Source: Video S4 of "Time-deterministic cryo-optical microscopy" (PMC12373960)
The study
The authors built an open-top chamber on an inverted microscope so that living cells can be flooded with very cold liquid cryogen (isopentane/propane, about -185 °C) while being filmed, and then imaged while cold.

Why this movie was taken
It tests freezing at a set delay after a light stimulus. Neonatal rat cardiomyocytes are loaded with Fluo-4 (calcium indicator, brighter when free calcium rises) and DMNPE-4 AM caged calcium, which releases calcium under UV. UV is focused on a cardiomyocyte for 60 ms; an electrically triggered injector is timed to freeze the sample 120 ms after UV. The buffer contains trehalose as cryoprotectant. Single widefield fluorescence panel, apparently in false colour from dark/blue (dim) to green/yellow (bright). 100 frames per second; printed clock from -14400 to 820 ms. Which event is time zero is not certain. The banner reads "Live" or "Cryofixed". Scale bar 5 µm.

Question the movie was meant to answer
How does the Fluo-4 signal change in space and time before and after the UV pulse and the arrival of the cryogen?

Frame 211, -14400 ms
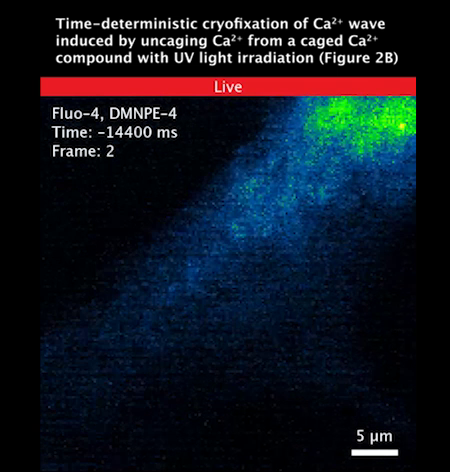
The cardiomyocyte appears to be at or near rest, with free calcium low through most of the part in view. Fluo-4 is dim along the tapering arm of the cell and much stronger at its broad end. A single frame cannot say whether that end holds more calcium. In widefield, a thicker cell body, probably around the nucleus, or more trapped dye would look the same, and a spontaneous local release is also possible.

In heart muscle generally, resting cytosolic calcium is near 100 nM while the sarcoplasmic reticulum holds a large store. Calcium entering through L-type channels opens ryanodine receptors, and the released calcium opens neighbouring ones, so a local rise can spread as a wave. SERCA then refills the store and the sodium-calcium exchanger exports the rest; neonatal cells, with sparse T-tubules and an immature reticulum, lean more on entry and exchange across the surface membrane.

The experiment bypasses the membrane trigger. UV will break DMNPE-4, freeing its calcium inside the cell, and the cryogen should then halt diffusion, channel gating and pumping before the signal decays. This frame, more than 14 s before the printed zero, gives the uneven baseline against which any later rise must be judged.

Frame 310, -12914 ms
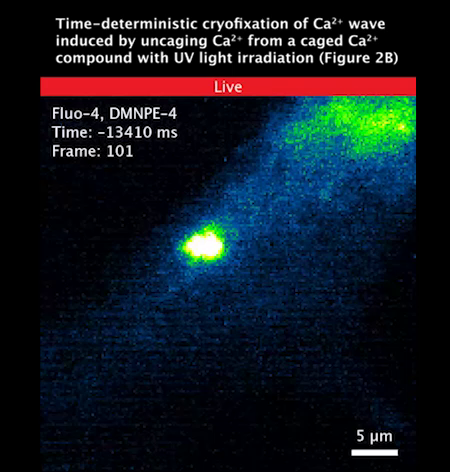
A local pulse of calcium has probably just been released in the arm of the cardiomyocyte. By -13410 ms Fluo-4 saturates over a patch nearly 4 µm long that was dim 30 ms earlier, while the rest of the arm stays near baseline. The patch is much stronger than the faint flicker seen earlier along the arm, so focused UV splitting DMNPE-4 fits better than a spontaneous calcium spark, typically about 2 µm across. This would be an earlier pulse, well before the printed zero, perhaps a test of the response. Fluorescence excited directly by UV could also contribute, so the peak cannot be read as a calcium concentration. No wave is visible yet; cytosolic buffers slow calcium's escape, and ryanodine receptors beside the patch may not have been recruited.

The broad end is active on its own. Its Fluo-4 rises within about 100 ms to a peak near -13950 ms and fades over some 300 ms, then rises again from -13470 ms, before the pulse. A fixed bright point inside it does not shift, so calcium release, probably through ryanodine receptors, fits better than contraction. A small site beside it also flares from -13500 to -13440 ms, like a spark. These releases ride on a steady brightness that thickness or dye could still explain.

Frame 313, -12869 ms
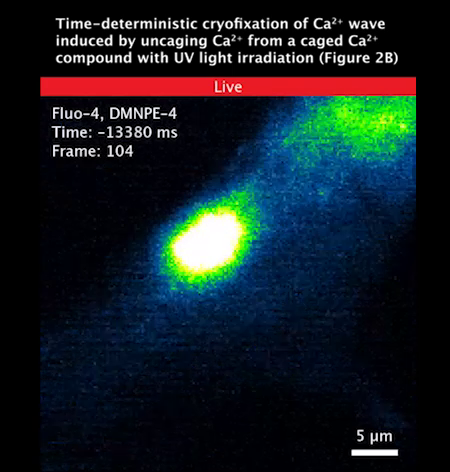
The calcium rise in the arm is still growing and beginning to spread through the cytosol. In 30 ms on the printed clock, the saturated Fluo-4 core grows from about 4 by 2 to 8 by 5 µm, with a weaker rim reaching toward the broad end. One edge of the cell, some 5 µm from the centre, cuts the rise off on that side; elsewhere nothing visible confines it.

Each end advances about 2 µm, or roughly 70 µm/s, within the 50 to 100 µm/s of calcium waves in isolated ventricular myocytes (PMC13754233), so ryanodine receptors may now be joining in. However, buffered diffusion could cover a similar distance in this time, and if the 60 ms UV pulse is still on, continued uncaging would also enlarge the saturated area. Regeneration would show as a front that keeps its speed and height farther out, whereas diffusion would slow and fade. The broad end keeps the level of its own earlier release and has not responded, so the rise remains local.

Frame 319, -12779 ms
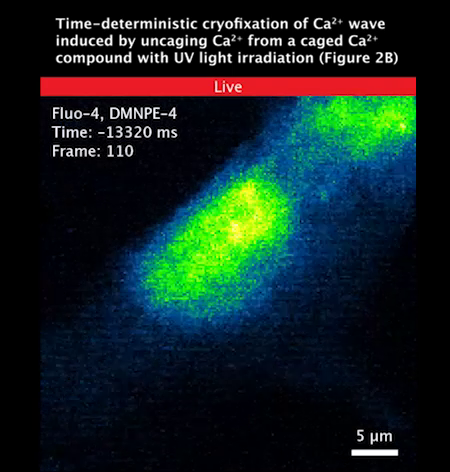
The cardiomyocyte now carries a spreading calcium rise that seems to outlast the UV pulse. By -13350 ms Fluo-4 has lost its saturated core, too abruptly for SERCA and sodium-calcium exchange, which generally need hundreds of milliseconds. UV shut-off, ending any directly excited fluorescence, fits best, with buffers and remaining cage perhaps binding some calcium. The earlier spread of the saturated core is therefore a poor measure of wave speed.

The elevated region lengthens from about 14 to 18 to 20 µm by -13320 ms, each end advancing at very roughly 40 to 65 µm/s. The part facing the broad end is brightest, but the resting arm is already brighter there. Relative to rest, Fluo-4 stands about five-fold higher from the centre out to some 6 µm on the opposite side, without a separate peak. Simple diffusion would lower the centre as it fills new cytosol, so ryanodine receptors are probably adding reticulum calcium, although Fluo-4 near saturation would also hide a falling centre. The broad end shows no clear response.

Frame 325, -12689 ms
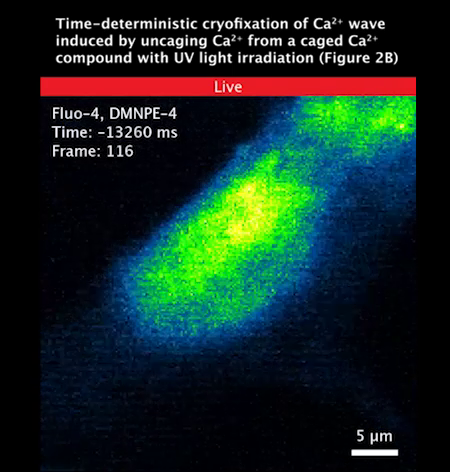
The calcium rise now looks more like a regenerating wave than diffusion from the uncaging site. Over 60 ms on the printed clock, the half-height front advances about 2.5 to 3 µm toward the broad end, toward the opposite end and into the flank, at roughly 40 to 50 µm/s. The interior holds at about five times its resting Fluo-4. Calcium merely redistributing would dim the centre as it fills new cytosol, and summed Fluo-4 in the arm has grown by more than half since the UV signal ended. This suggests fresh release, probably from the reticulum through ryanodine receptors. Dye near saturation could mimic part of it, because calcium leaving a saturated centre brightens new cytosol without dimming the old.

The spread is nearly even in every direction open to it, stopping only at the nearest cell edge. The opposite end and flank look weaker mainly because they were dimmer at rest; their proportional rise is at least as large. A narrow extension now approaches the broad end, which shows no clear response.

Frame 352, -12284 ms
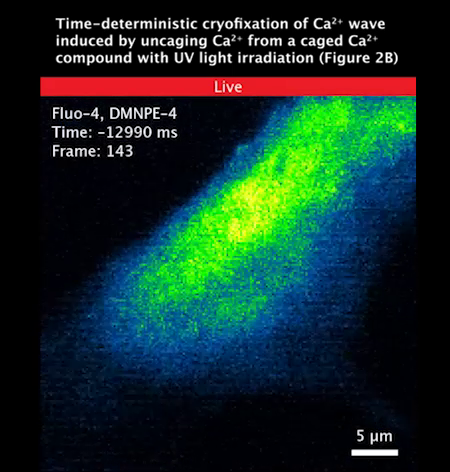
The calcium rise has crossed the last dim stretch of cytosol and joined the broad end of the cardiomyocyte. By about -13110 ms on the printed clock, elevated Fluo-4 bridges the gap of several micrometres, the half-height front moving at about 40 µm/s from 10 to 16 µm out. Simple buffered diffusion should keep slowing, so this fairly steady pace supports ryanodine receptors passing release from site to site. The rise does weaken on the way, from four- to five-fold near the centre to two- or three-fold in the link, against a brighter resting level there.

The same front moves toward the opposite end at a similar pace. It is still rising some 12 to 14 µm out, where it reaches four to five times rest, so the wave is not favouring the broad end. The flank has begun to dim after its own five-fold peak, as expected if SERCA and sodium-calcium exchange are starting to clear calcium. In the broad end, the side nearest the arm brightens until about -13080 ms as the wave arrives, while the far side dims as its own release subsides.

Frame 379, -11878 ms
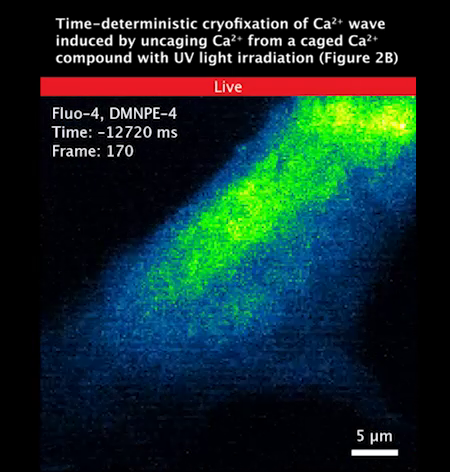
The cardiomyocyte's broad end releases calcium again, and more strongly than before. From -12990 to about -12810 ms on the printed clock most of the arm decays: its Fluo-4 core shrinks and the flank dims, consistent with SERCA, sodium-calcium exchange and diffusion, while the farthest visible stretch still brightens faintly. From -12780 ms the broad end brightens abruptly, most strongly on the side away from the arm, and by -12720 ms the rise extends toward the arm.

This is the third such release in view. It comes about 700 ms after the last one, which began before UV, and the first also preceded UV, so uncaging is not needed to explain it. The far side was still fading when the arm's wave arrived some 300 ms earlier, so delayed triggering by that wave is possible but not required; the added calcium may have made this release larger. Ryanodine receptors probably fire at a separate site, or a wave enters from cytosol out of view. An action potential should raise calcium cell-wide, yet the arm does not brighten, although its receptors may be refractory or its store depleted.

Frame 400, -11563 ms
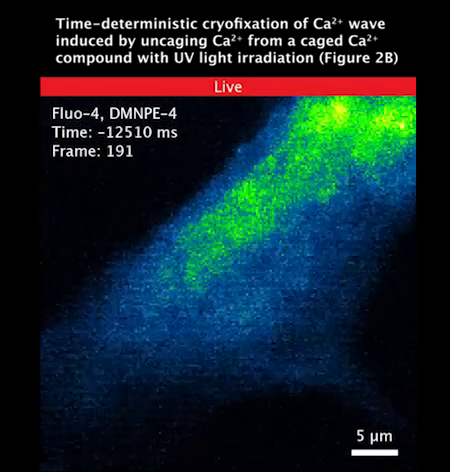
The cardiomyocyte is now mostly clearing calcium, and the broad end's latest release has not become a wave down the arm. Over 210 ms on the printed clock, the broad end begins to dim but stays high, while the stretch joining it to the arm gradually weakens. A front at the earlier 30 to 50 µm/s would have covered 6 to 10 µm, yet none enters the arm. Ryanodine receptors there may still be refractory or their stores only partly refilled, although release at the broad end may simply have been too weak to recruit them.

In the arm, the core loses its strongest Fluo-4 signal by about -12570 ms, and the centre, flank and opposite end all fall to about half their rise at nearly the same time. Calcium is therefore probably being removed throughout by SERCA and sodium-calcium exchange, with the dimmest regions fading from view first, so the apparent retreat of the tip is not a travelling front. Roughly a second after uncaging, the core remains raised; binding to buffers, including Fluo-4, probably slows its recovery.

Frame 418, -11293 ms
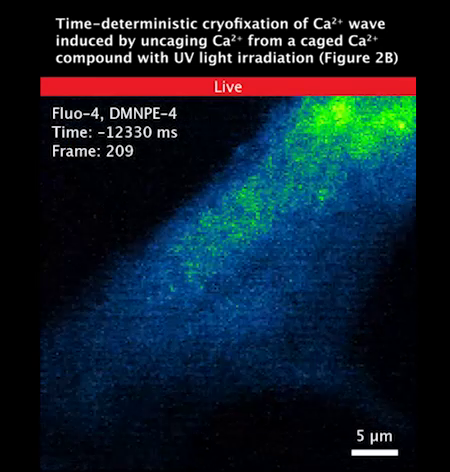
The cardiomyocyte is clearing calcium from both regions, and the fading link is separating the arm from the broad end again. Over 180 ms on the printed clock, Fluo-4 weakens steadily in the arm's core and in the linking stretch, with the core fading largely in place. Diffusion alone would widen the core as it dimmed, so SERCA and sodium-calcium exchange probably dominate now.

The broad end declines too: its far side has lost well over half of its latest rise within about 400 ms of the peak, and the side facing the arm also falls. It still looks bright mainly because it was bright at rest. This decline shows a release that ended rather than one held open. If the nucleus lies there, slow loss could prolong the remainder, since nuclear calcium decays more slowly than cytosolic calcium in rat ventricular myocytes (PMC6373492).

Still no front has entered the arm, although one moving at the earlier speed could have covered 12 to 20 µm. With over a second since uncaging, lasting refractoriness seems less likely than a weak trigger or a partly empty store.

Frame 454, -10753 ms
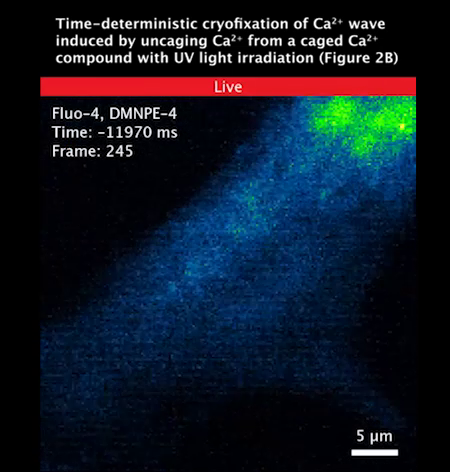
The cardiomyocyte's broad end releases calcium again, briefly and locally, while the arm returns almost to rest. Around -12210 ms on the printed clock, Fluo-4 brightens in the broad end, most strongly on the side away from the arm. It stays high at -12150 ms and fades to its starting level by -11970 ms. This comes about 500 ms after the previous release, on the same side, so a cluster of ryanodine receptors there, or a source just out of view, may be firing repeatedly as its store refills. Slow nuclear decay alone would not produce this rise.

The arm again does not respond, although a front at 30 to 50 µm/s could have covered 7 to 12 µm since the rise. The linking stretch dims throughout and only a faint core remains, about 1.4 s after uncaging, consistent with SERCA and sodium-calcium exchange nearly completing removal. The release was probably too small or too distant to recruit the arm's receptors, though their stores may still be partly empty.

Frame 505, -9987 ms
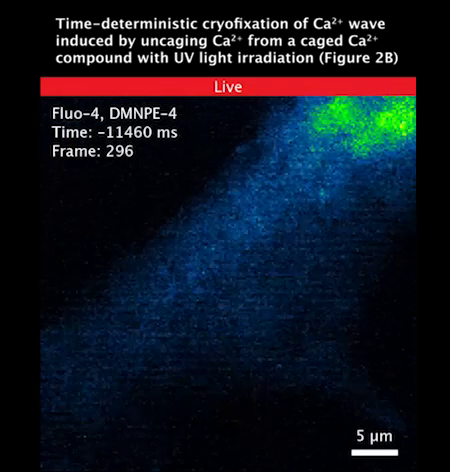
The cardiomyocyte's arm has now cleared nearly all the calcium from the uncaging, while the broad end goes through another brief rise. Between -11880 and -11790 ms on the printed clock, Fluo-4 strengthens there, again mainly on the side away from the arm, and by -11640 ms it is near its earlier level; a smaller rise follows near -11490 ms. With the peaks near -13950, -13440, -12720 and -12210 ms, the larger rise is the fifth, spaced irregularly by some 420 to 720 ms. Such spacing suggests a repeating source, probably ryanodine receptors firing as their store refills, or activity in cytosol just out of view. A fixed bright point there does not move with the rises, so contraction explains little of them.

The arm's last faint core fades into an even background about 2 s after uncaging, consistent with SERCA and sodium-calcium exchange restoring rest. Still it does not respond, so lingering refractoriness now explains its silence less well than weak coupling to the broad end. A dim spot between them stays put throughout, where a spark-like flare appeared before the pulse, so it may be standing dye, a release site or both.

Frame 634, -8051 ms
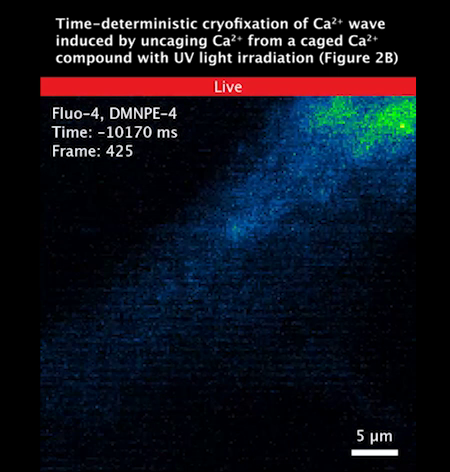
The cardiomyocyte's broad end keeps releasing calcium while its arm, near rest, makes only spark-like releases. On the printed clock, Fluo-4 on the far side jumps from -11070 ms to a peak near -10980 ms, about as large a rise as at -12210 ms, and fades by -10700 ms; smaller rises peak near -10550 and -10240 ms. The intervals run from about 300 to 500 ms, so the source repeats without a strict rhythm, as expected if ryanodine receptors fire by chance once their store has refilled. None enters the arm as a wave.

At -10170 ms Fluo-4 rises in the arm in a spot about 2 µm across, nearly double its surroundings, with a weaker streak some 4 to 5 µm long toward the broad end; neither stood out 210 ms earlier. A fainter patch appeared in nearly the same place at -11040 ms and was gone by -10830 ms. The size and brevity fit a calcium spark from a ryanodine receptor cluster that can fire more than once, though bright cytosol moving into focus is possible. No wave has followed so far. The arm's flank dims further, consistent with residual calcium removal, although bleaching could contribute.

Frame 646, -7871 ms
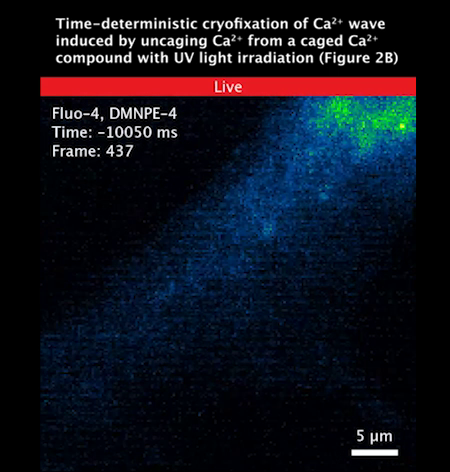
The cardiomyocyte's arm is probably making isolated calcium sparks rather than starting a wave. The release spot at -10170 ms on the printed clock is gone by -10140 ms, leaving a diffuse glow beside it toward the broad end that weakens and becomes patchy. Loss within about 30 ms fits a spark, in which a cluster of ryanodine receptors closes and calcium disperses into buffers and SERCA. It makes a lasting dye deposit or slow focus drift less likely.

At -10050 ms a smaller spot, about 1 to 2 µm across, appears some 3 to 4 µm away. Calcium from the first site could have primed it, since the delay would suit a slow wave, but no front links the two, so independent firing is simpler. It is faint and seen in only one frame here, so noise is possible.

The persistent spot nearer the broad end stays in place without flaring, and the broad end itself only fades from its last release.

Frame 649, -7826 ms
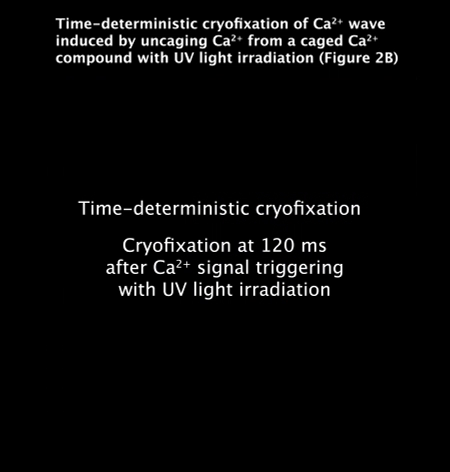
The cardiomyocyte is out of view in this interval, replaced by a text card, so nothing can be said about its calcium or whether the faint possible spark at -10050 ms on the printed clock led to anything. The card announces freezing 120 ms after UV triggering, which supports reading the earlier pulse as a live trial of the response.

That trial suggests why this delay is informative. Roughly 120 ms after the pulse appeared, the Fluo-4 rise was nearly 20 µm long and still spreading, had not reached the broad end, and was barely touched by SERCA and sodium-calcium exchange, which took over a second to clear it. Freezing then should trap a wave in transit, if release repeats similarly. The cell had nearly returned to rest, but its stores and remaining cage may differ from before, so a second response need not match the first.

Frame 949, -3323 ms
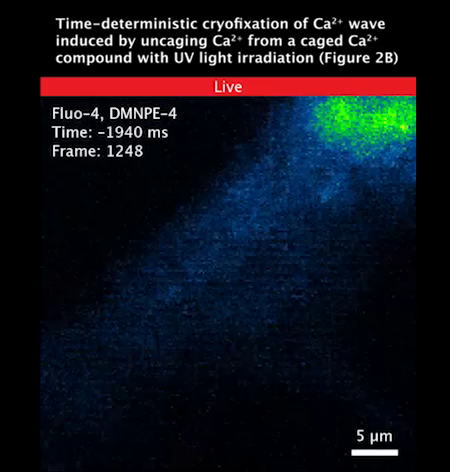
The cardiomyocyte's arm is back at rest about 11.5 s after the first uncaging, on a printed clock now at -1940 ms. Fluo-4 is low and fairly even along the arm, with no spark, front or leftover core where calcium was released, so SERCA and sodium-calcium exchange have probably restored resting calcium and the reticulum has had time to refill. That makes lingering refractoriness unlikely to limit a second response, whereas cage already split at that site could weaken it unless fresh cage has diffused in.

The broad end remains much brighter than the arm, as at the start. One frame cannot separate its standing brightness from another brief release. Beside it, the dim spot is now a streak a few micrometres long, so a small release there is as likely as trapped dye alone.

The outline matches and the frame count fits a continuous recording, so this is probably the same cell, but roughly 8 s went unseen and sparks or waves may have passed.

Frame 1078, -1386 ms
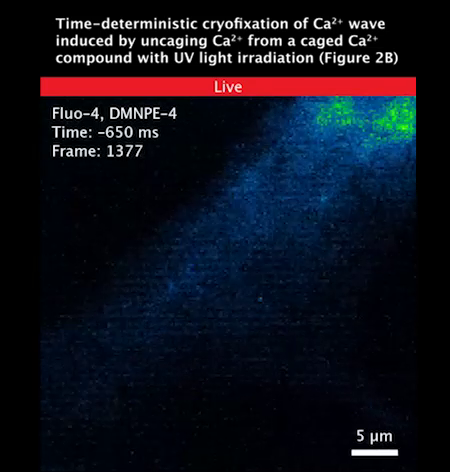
The cardiomyocyte is still waiting for its second UV pulse, with the arm near rest and the broad end releasing calcium on its own. On the printed clock, Fluo-4 at its far side falls from -1940 to -1610 ms, jumps by -1550 ms and stays high until about -1400 ms, falls again to -1040 ms, then rises from -980 to about -930 ms and fades by -650 ms. The bright state at -1940 ms was therefore probably another release on top of a standing signal in two lobes, which persist from thickness or dye. Ryanodine receptors probably fire there as the store refills, with some 600 ms between these two releases.

The fixed spot beside it also varies: it nearly vanishes at -1310 ms, spreads into a patch about 4 to 5 µm long at -1070 ms, then shrinks again, as a recurring spark site would. The arm itself makes brief spots some 2 to 3 µm across, at -1580, -860 and -800 ms, the last close to the earlier uncaging site, and all fit sparks.

No wave follows, so local releases are not recruiting the arm, and the coming pulse should meet a low baseline there.

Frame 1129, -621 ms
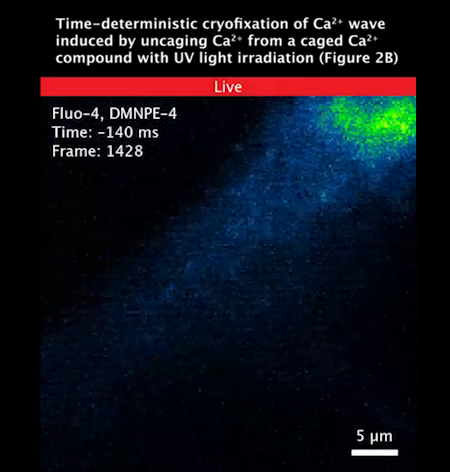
The cardiomyocyte's broad end is firing another release of its own just before the second uncaging, while the arm stays at a low baseline. On the printed clock, Fluo-4 there rises on the far side at -560 ms, falls by -470 ms and stays low to -230 ms. It then climbs within 90 ms to a new peak by -140 ms, this time filling the gap between the two lobes, so more of the cytosol takes part. With the peak near -930 ms, the spacing is roughly 370 to 420 ms, fitting ryanodine receptors that fire irregularly as their store refills, or activity just out of view.

The arm makes only spark-like spots. The clearest, about 2 to 3 µm across at -560 to -530 ms and gone by -470 ms, lies within about 1 µm of the spark seen at -10170 ms, so one receptor cluster may be firing repeatedly. The recurring site beside the broad end widens at the same moment, perhaps by chance.

The latest rise probably precedes UV, since the arm shows no uncaging response, so calcium later trapped at the broad end need not come from the UV-triggered wave.

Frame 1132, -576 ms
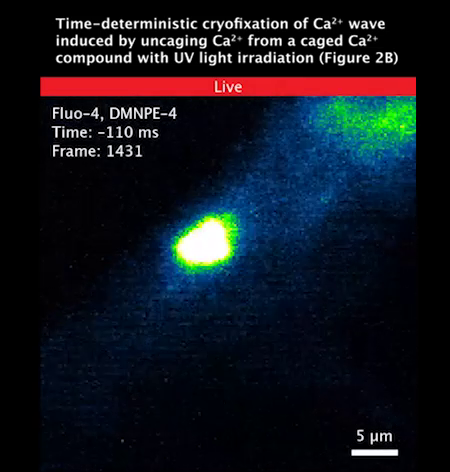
The cardiomyocyte's arm has just received its second calcium load, most likely from UV splitting DMNPE-4. Between -140 and -110 ms on the printed clock, Fluo-4 goes from resting level to saturation over about 5 to 6 µm, with a weaker rim reaching slightly farther toward the broad end. This timing suggests that zero marks the planned freeze, with UV starting near -120 ms.

Buffered calcium would diffuse only about 1 to 2 µm in up to 30 ms, so the patch probably reflects mainly the illuminated spot, cut off on one side by the cell edge. Ryanodine receptors may be joining in, but no separate front is visible. The pulse should still be on, so directly excited fluorescence could contribute, and saturation cannot show whether cage already used at the first trial reduced the release.

The broad end dims slightly and the link to it stays near baseline, confirming that its rise at -140 ms was not driven by this uncaging.

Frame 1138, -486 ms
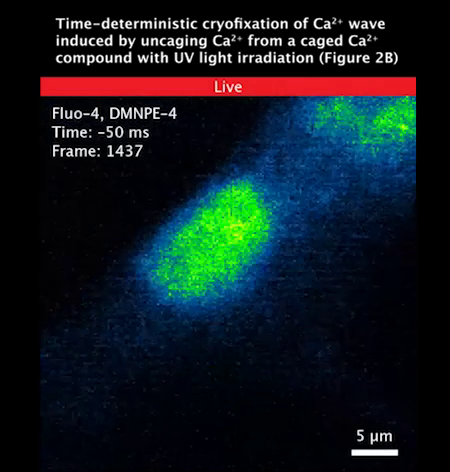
The cardiomyocyte's arm now carries a calcium rise that spreads after the UV pulse has apparently ended. By -50 ms on the printed clock, Fluo-4 has lost the saturated core still present at -80 ms. This is what a 60 ms pulse starting near -120 ms should give, so it strengthens the reading of zero as the planned freeze and suggests that much of the saturation was directly excited fluorescence.

The elevated region lengthens from roughly 8 to 11 to 15 µm, each end advancing at about 50 to 65 µm/s, while the flank toward the cell interior also fills. Relative to rest, Fluo-4 is about equally raised from the centre to some 6 µm toward the opposite end, so the brighter part facing the broad end mainly reflects a brighter resting arm. A broad even plateau fits ryanodine receptors adding reticulum calcium, but a saturated dye would look similar this early. The size and shape closely match the first trial at this stage, so stores and cage seem sufficient for a repeat.

The broad end fades back into two lobes, its own release subsiding. Several micrometres of near-baseline cytosol still separate it from the wave.

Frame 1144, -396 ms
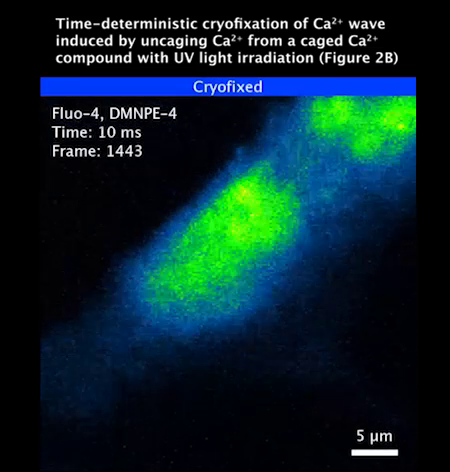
The cardiomyocyte's calcium wave appears to have been caught in transit, with freezing falling between -20 and 10 ms on the printed clock, which supports zero as the freeze. While still live, the rise gains about 1.5 µm toward the broad end by -20 ms, near 50 µm/s, as the flank keeps filling, consistent with ryanodine receptors still recruiting their neighbours.

By 10 ms Fluo-4 is brighter in all the cytosol that was near rest, by roughly one half or more: in the broad end, which was fading, in the linking stretch and in the far arm. The wave's core hardly changes. No wave at this speed could reach both ends within 30 ms, so this is probably cooling acting on the dye, and because bright and dim regions change unequally, it may raise calcium-free Fluo-4 more than the bound form. Other cardiomyocytes frozen in this study behave alike: resting cytosol brightens about two-fold while the brightest regions hold or dim on the display. Brightness before and after is therefore not directly comparable, and the last 1 to 1.5 µm of apparent advance may be partly this brightening.

The wave's outline survives, still several micrometres short of the broad end. Only later frames can show that diffusion, channel gating and pumping have stopped.

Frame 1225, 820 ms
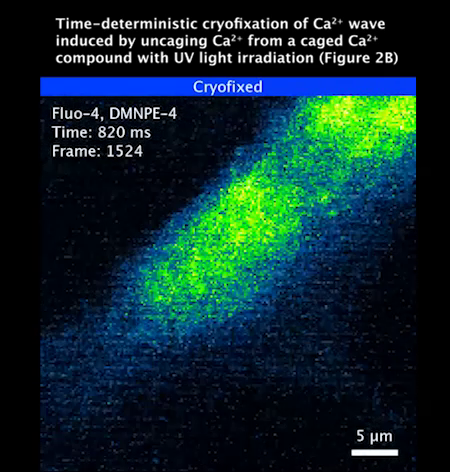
The cardiomyocyte now holds its calcium wave in place, evidence that freezing has stopped diffusion, channel gating and pumping at the scale visible here. From 130 to 820 ms on the printed clock, the Fluo-4 pattern keeps its outline without advancing or decaying. At about 50 µm/s a live front would have travelled some 35 µm; in the first trial it reached the broad end within about 300 ms. The broad end's repeated releases have also ceased, and the recurring spark site beside it stays fixed.

The exception is early: between 10 and 130 ms, the linking cytosol brightens relative to the wave, broadly rather than as a front. Cooling was probably still under way, perhaps raising the fluorescence of calcium-free Fluo-4 more than that of the bound dye. Some calcium movement before complete arrest remains possible, and the grainier signal suggests rescaled display. The wave's position is thus better preserved than its relative calcium levels, and nanometre-scale motion or ice damage cannot be judged here.

